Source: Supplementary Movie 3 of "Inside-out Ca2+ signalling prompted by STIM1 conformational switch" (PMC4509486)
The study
STIM1 is a calcium sensor protein of the endoplasmic reticulum (ER) membrane that can open ORAI1 calcium channels in the plasma membrane. The authors split STIM1 into two separately tagged pieces and test how changes in its transmembrane segment and its cytosolic parts affect how the pieces behave in living cells.

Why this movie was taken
Live HEK293 cells co-express YFP-SOAR (left panel; SOAR is the minimal ORAI1-activating part of STIM1, without a membrane anchor) and STIM1-1-310-CFP carrying the C227W point mutation in the transmembrane segment (right panel; luminal part, transmembrane segment and first cytosolic coiled coil). Both panels are grey-scale confocal images of the same field. Ionomycin (2.5 µM), used to empty ER calcium stores, is labelled in the last frame but not in the first; the exact time of addition is not known here. The printed clock runs from 0 to 280 s over 15 frames, about 20 s apart. Scale bar 5 µm.

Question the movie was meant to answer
Where is each of the two proteins in the cell, and does either distribution change when ionomycin is added?

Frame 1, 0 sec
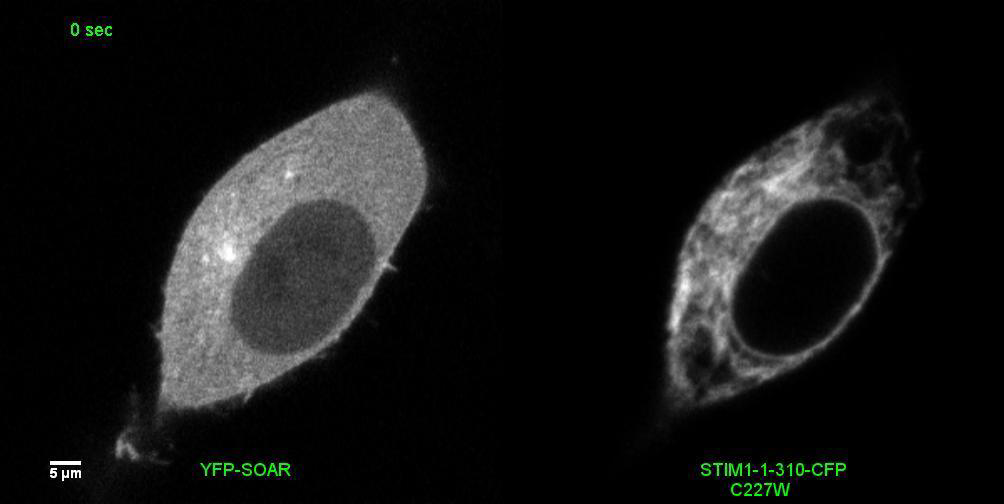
STIM1 reports the calcium level inside the ER. In the resting full-length protein, luminal calcium keeps the sensor domain quiet, and the first cytosolic coiled coil (CC1) holds SOAR folded back near the ER membrane. When the store empties, the luminal domains pair, the transmembrane segments rearrange, and CC1 lets SOAR go so it can reach ORAI1 at the plasma membrane. Splitting the protein makes that clamp visible: SOAR has no anchor of its own, so it should trace the ER only if CC1 on the other piece binds it. In other work with a similar wild-type pair, that is what happens at rest, and ionomycin disperses the free piece into the cytosol [PMC9304783].

With no ionomycin label yet, the two pieces already appear largely uncoupled. STIM1-1-310-CFP C227W is in the ER, forming a reticular network continuous with the nuclear envelope. YFP-SOAR instead fills the cytosol, about a quarter brighter over the ER-rich side than in the ER-poor tip, and reaches the nucleus at roughly 43% of the cytosolic level; it draws no nuclear-envelope ring and no clear plasma-membrane rim. In the wild-type cell of Supplementary Movie 2, SOAR before ionomycin draws the ER network and nuclear envelope instead, so C227W probably leaves CC1 in a released, active-like state while stores are presumably full. Weak or transient binding could still be hidden by excess SOAR. The few bright perinuclear spots are probably aggregates or vesicles.

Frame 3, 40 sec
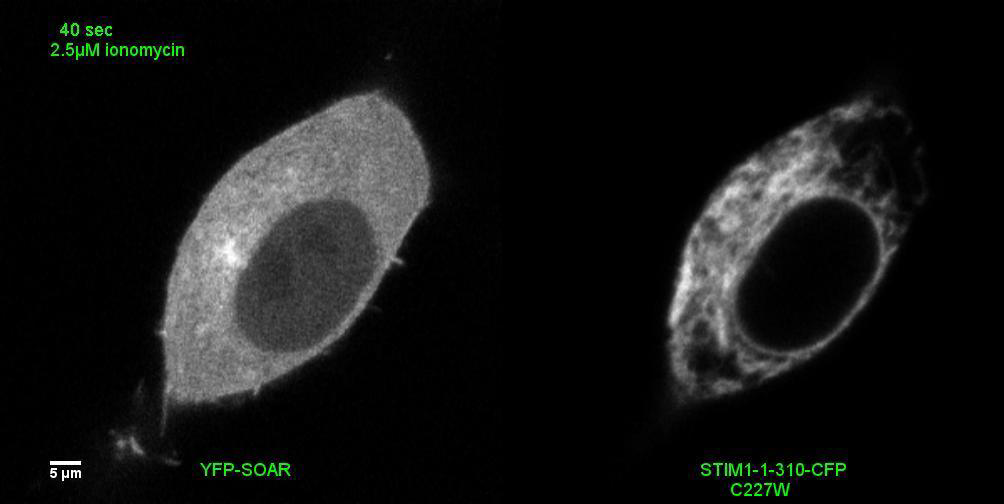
Ionomycin has now been applied, its label first appearing between 20 and 40 s, but neither piece has visibly responded. YFP-SOAR is still spread through the cytosol and weaker in the nucleus, with no ER network and no clear rim at the plasma membrane. If CC1 on the C227W piece is already released, emptying the store would leave little SOAR to set free, so a flat response is what that model predicts. It is also too early to count as a test: at the same clock time the wild-type cell of Supplementary Movie 2 still holds SOAR on its ER, and nothing here reports ER calcium directly.

STIM1-1-310-CFP C227W remains in a connected network and nuclear envelope, without obvious clusters. ER strands shift around the sparse region near the cell's tip, probably through ordinary ER remodelling, since this is under way before the label appears. The cell's narrow lower end also starts to pull in by 20 s, leaving SOAR-containing strands outside it, so this retraction too began before the label. One small YFP-SOAR spot fades by 20 s and probably left the focal plane.

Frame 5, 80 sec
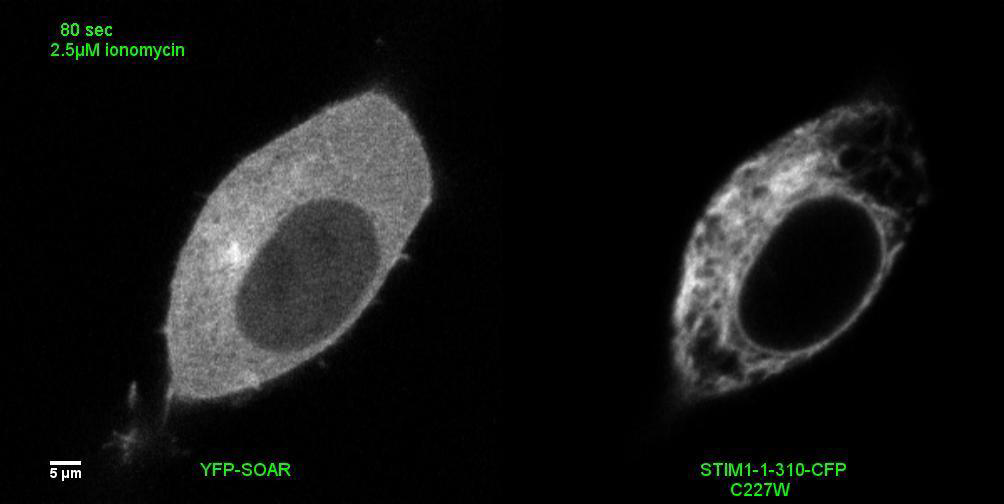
SOAR still behaves as a free cytosolic protein at a time when a working clamp would have shown itself. In the wild-type cell of Supplementary Movie 2, SOAR leaves the ER for the cytosol between 60 and 80 s on the same clock, within about a minute of the label. Here YFP-SOAR shows no such step: it stays diffuse, with no nuclear-envelope ring and no continuous plasma-membrane rim, as it was before the label. The lack of a rim does not argue against release: endogenous ORAI1 in HEK293 cells is probably too scarce to concentrate overexpressed SOAR visibly. A clamp already open in C227W fits well, though store emptying in this cell is inferred. A small YFP-SOAR patch at the lower margin was already present there at 0 to 20 s, so it is not a response to ionomycin.

STIM1-1-310-CFP C227W keeps its ER and nuclear-envelope pattern without clear puncta. The ER keeps remodelling: the dense ER lobe between the nucleus and the tip draws back by 60 s, and by 80 s a mesh of fine strands with a rounded loop occupies that region. Gaps within the denser network look somewhat rounder, perhaps around mitochondria or vesicles, but movement through the focal plane could look the same.

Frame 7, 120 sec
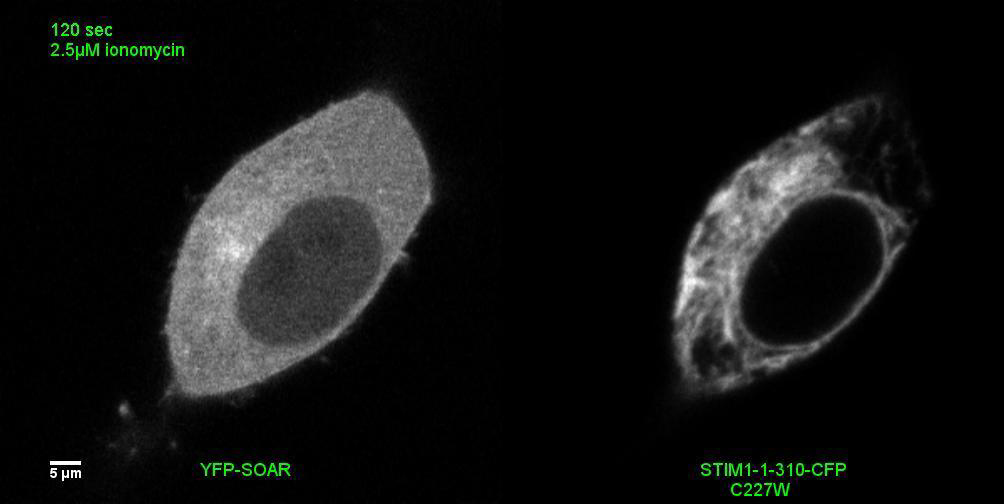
SOAR still shows no sign of changing partner or place, 80 to 100 s after the ionomycin label first appeared. YFP-SOAR remains diffuse through the cytosol, without a nuclear-envelope ring or continuous plasma-membrane rim. By this clock time the wild-type cell of Supplementary Movie 2 has fully switched from an ER pattern to a diffuse one, so a merely slow response is unlikely here. The fine texture SOAR shares with the ER piece is no stronger in this cell than in that wild-type cell after release, so any remaining hold is small. The data still cannot separate a C227W clamp that was already open from one that never binds SOAR well.

STIM1-1-310-CFP C227W stays in the network and nuclear envelope without distinct puncta. The ER keeps rearranging: the rounded loop near the tip is lost by 120 s, leaving sparse strands there, while the denser network looks more streaked. The rounder gaps noted at 80 s did not progress, which weakens the idea of sustained organelle swelling and favours ordinary remodelling or movement through focus. The perinuclear SOAR spot looks less compact, perhaps for the same reason.

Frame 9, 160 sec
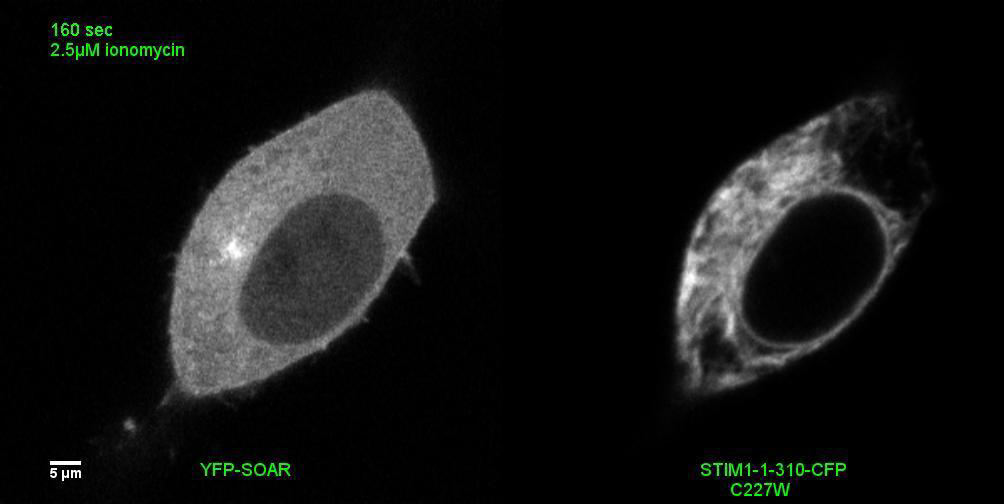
SOAR remains a freely diffusing cytosolic protein 120 to 140 s after the ionomycin label first appeared. YFP-SOAR still makes no ER network, nuclear-envelope ring or continuous plasma-membrane rim. It also fills a thin protrusion that grows from a stub beside the nucleus between 120 and 160 s, as a soluble protein would. The longer flat response remains consistent with CC1 already open in C227W, although it does not prove that the store has emptied.

The perinuclear YFP-SOAR spot turns compact and bright by 140 s and is only slightly more irregular at 160 s, when it still stands out more than at any time up to 120 s. No matching bright spot stands out in STIM1-1-310-CFP C227W, so joint clustering with the ER piece is unlikely. A SOAR aggregate or vesicle coming into focus is one explanation; SOAR gathering on a perinuclear compartment is another.

STIM1-1-310-CFP C227W keeps its ER and nuclear-envelope pattern without puncta. The tip is now poorer in ER than at any earlier stage, its signal down by more than a third since the start. ER gaps near the cell's narrow lower end open into rounded loops and then change shape again, which fits reversible remodelling better than progressive swelling.

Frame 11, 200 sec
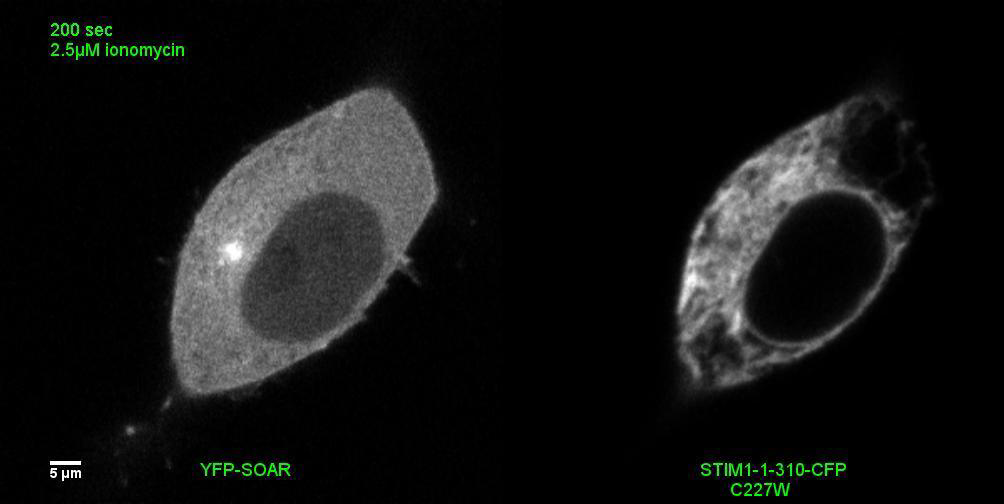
SOAR and the C227W piece stay apart 160 to 180 s after the ionomycin label first appeared: YFP-SOAR is still diffuse, with no ER pattern, nuclear-envelope ring or continuous plasma-membrane rim. The perinuclear SOAR spot is brighter again, now about 1.65 times its surroundings against about 1.4 during the first 120 s, and it has stayed raised since 140 s. This is a lasting gain rather than another flicker. It still has no clear counterpart in the ER piece, so it reports SOAR gathering, or moving into focus, on something other than that ER.

STIM1-1-310-CFP C227W also forms no distinct clusters, but that is weak evidence about the sensor. This piece lacks both SOAR, which supports clustering, and the C-terminal polybasic tail, which binds plasma-membrane lipid and helps stabilise full-length STIM1 puncta in other work [PMC4246082], so its luminal domains could pair without visible puncta.

The ER keeps reshaping. Near the tip, a few tubules cross the cleared area and follow the cell margin; their small knots are probably tubule junctions. A round gap in the dense ER, perhaps around an organelle, stands out at 180 s and shrinks by 200 s, again arguing against progressive swelling.

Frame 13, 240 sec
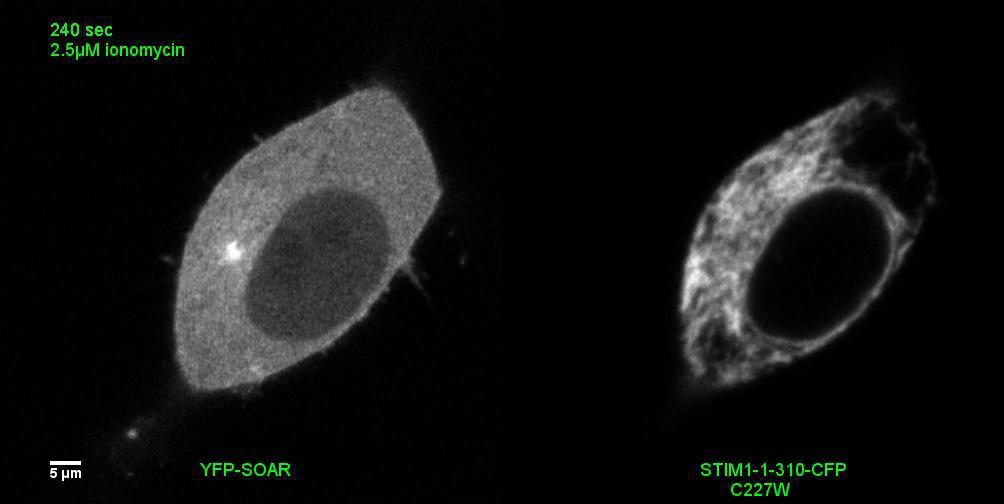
SOAR remains free of the C227W piece 200 to 220 s after the ionomycin label first appeared, with no ER pattern, nuclear-envelope ring or continuous plasma-membrane rim. Its nuclear signal, about 45% of the cytosolic level, supports a long-standing release. In the wild-type cell of Supplementary Movie 2, the nucleus holds only about 12% while SOAR is on the ER, and under 20% even 200 s after release. SOAR forms dimers in other work, and a YFP-SOAR dimer of roughly 75 kDa would cross nuclear pores slowly, so the fuller nucleus here has probably been loading since long before ionomycin.

The thin protrusion beside the nucleus roughly doubles in length between 200 and 220 s and persists at 240 s. YFP-SOAR enters it while STIM1-1-310-CFP C227W does not visibly follow, as expected for a soluble protein beside one confined to ER. A small YFP-SOAR patch reappears near the lower margin at 240 s, about where one sat at 0, 20 and 80 s. Since it was there before the label, a recurring membrane fold or vesicle is likelier than recruitment to ORAI1.

The C227W piece still forms no distinct puncta. A tubule loop at the margin near the tip stands out at 220 s and opens or leaves focus by 240 s, so ER remodelling continues.

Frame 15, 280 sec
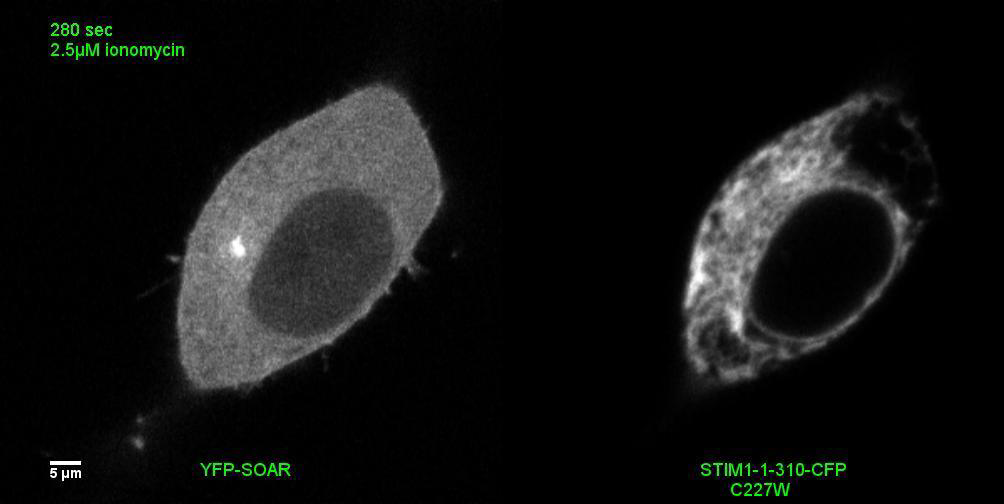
SOAR ends the recording as it began, a soluble cytosolic protein not visibly held by the C227W piece, 240 to 260 s after the ionomycin label first appeared. YFP-SOAR still draws no ER network, nuclear-envelope ring or continuous plasma-membrane rim, and STIM1-1-310-CFP C227W stays in the ER without distinct puncta. One small drift appears: SOAR has become more even, its excess over the ER-rich side falling from about 25% at the start to 14%, mostly since 180 s. That is gradual, unlike the step seen within 20 s in the wild-type cell of Supplementary Movie 2. It could be a small held fraction letting go, or uneven bleaching and a change in cell shape. The simplest reading remains that C227W already has CC1 released, leaving store depletion little SOAR to free; this cell lacks a direct readout of ER calcium.

The YFP-SOAR patch at the lower margin is gone by 260 s, with only a faint one near there at 280 s, so it comes and goes. The protrusion beside the nucleus fades to a stub by 280 s while a faint thread shows on the opposite side. The narrow lower end has kept pulling in while the opposite tip edged forward, leaving the cell about 5 to 7% shorter than at 0 s. The ER also keeps remodelling: the gap between the nuclear envelope and neighbouring strands near the lower end, open at several earlier times, is clear again.

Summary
STIM1 senses ER calcium. In the resting protein, CC1 holds SOAR back near the ER; in other work, store depletion rearranges the transmembrane segments and releases SOAR to open ORAI1. With the protein split in two, YFP-SOAR should trace the ER only where CC1 on the anchored piece holds it. The wild-type cell of Supplementary Movie 2 shows this: SOAR lies on the ER until 60 s and is cytosolic by 80 s, after a label first seen at 40 s.

Here, at 0 s and before the label, YFP-SOAR already fills the cytosol and is weaker in the nucleus, while STIM1-1-310-CFP C227W occupies the ER network and nuclear envelope. The label first appears between 20 and 40 s. Through 280 s, SOAR draws no ER network, nuclear-envelope ring or continuous plasma-membrane rim, and the C227W piece forms no distinct puncta. A CC1 already released would explain this, because store depletion would have little SOAR left to free. Meanwhile the ER keeps remodelling, a perinuclear SOAR spot brightens from 140 s, thin protrusions extend and shorten, and the cell's narrow lower end retracts.

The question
The movie clearly answers where the proteins are: YFP-SOAR is mainly cytosolic and partly excluded from the nucleus, and STIM1-1-310-CFP C227W is in the ER and nuclear envelope. Neither shows the step that ionomycin causes in the wild-type cell. The fine texture SOAR shares with the ER piece (correlation about 0.35 until 200 s, 0.26 at 280 s) resembles the wild-type cell after release (about 0.3), not before (above 0.6). SOAR does become slightly more even, mostly after 180 s, a slow drift with no clear cause.

It only partly answers why. The comparison favours a CC1 clamp already opened by C227W, but each condition is one cell, and weak binding, excess SOAR or incomplete store emptying could contribute. In Supplementary Movie 1, where cells also express ORAI1, SOAR near the membrane rises about threefold after ionomycin with the wild-type piece but is bright from the start with C227W, which supports early release. ER calcium and channel activity are not measured here.

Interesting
The ER thins near the cell tip, losing about 40% of its signal there by 140 s and then staying sparse, with marginal tubules and passing loops. SOAR fills this zone, so it is cytosol rather than a vacuole. ER may be retracting or leaving the focal plane; I am confident of the thinning but not of its cause. Z-stacks with actin and microtubule markers, with and without ionomycin, would test it.

A perinuclear SOAR spot rises from about 1.4 times its surroundings (0 to 120 s) to 1.7 or 1.8 times (220 to 280 s) without a clear ER counterpart. SOAR also lights a perinuclear cluster after release in the wild-type cell, so free SOAR may gather on a compartment there; an aggregate or focus change is also possible, and confidence is low. Photobleaching recovery plus lysosome, Golgi and centrosome markers could distinguish these.

The nucleus holds about 45% of the cytosolic SOAR level, against under 20% in the wild-type cell even 200 s after release. SOAR probably enters the nucleus slowly, so this may record how long it has been free. Cells matched for expression and followed for an hour after release would test that.

The lower end retracts from before the label and the cell shortens by about 5 to 7%, leaving SOAR-containing strands that dwindle to a bead. Protrusions, probably filopodia, also come and go. A calcium effect on either is doubtful without a vehicle control.

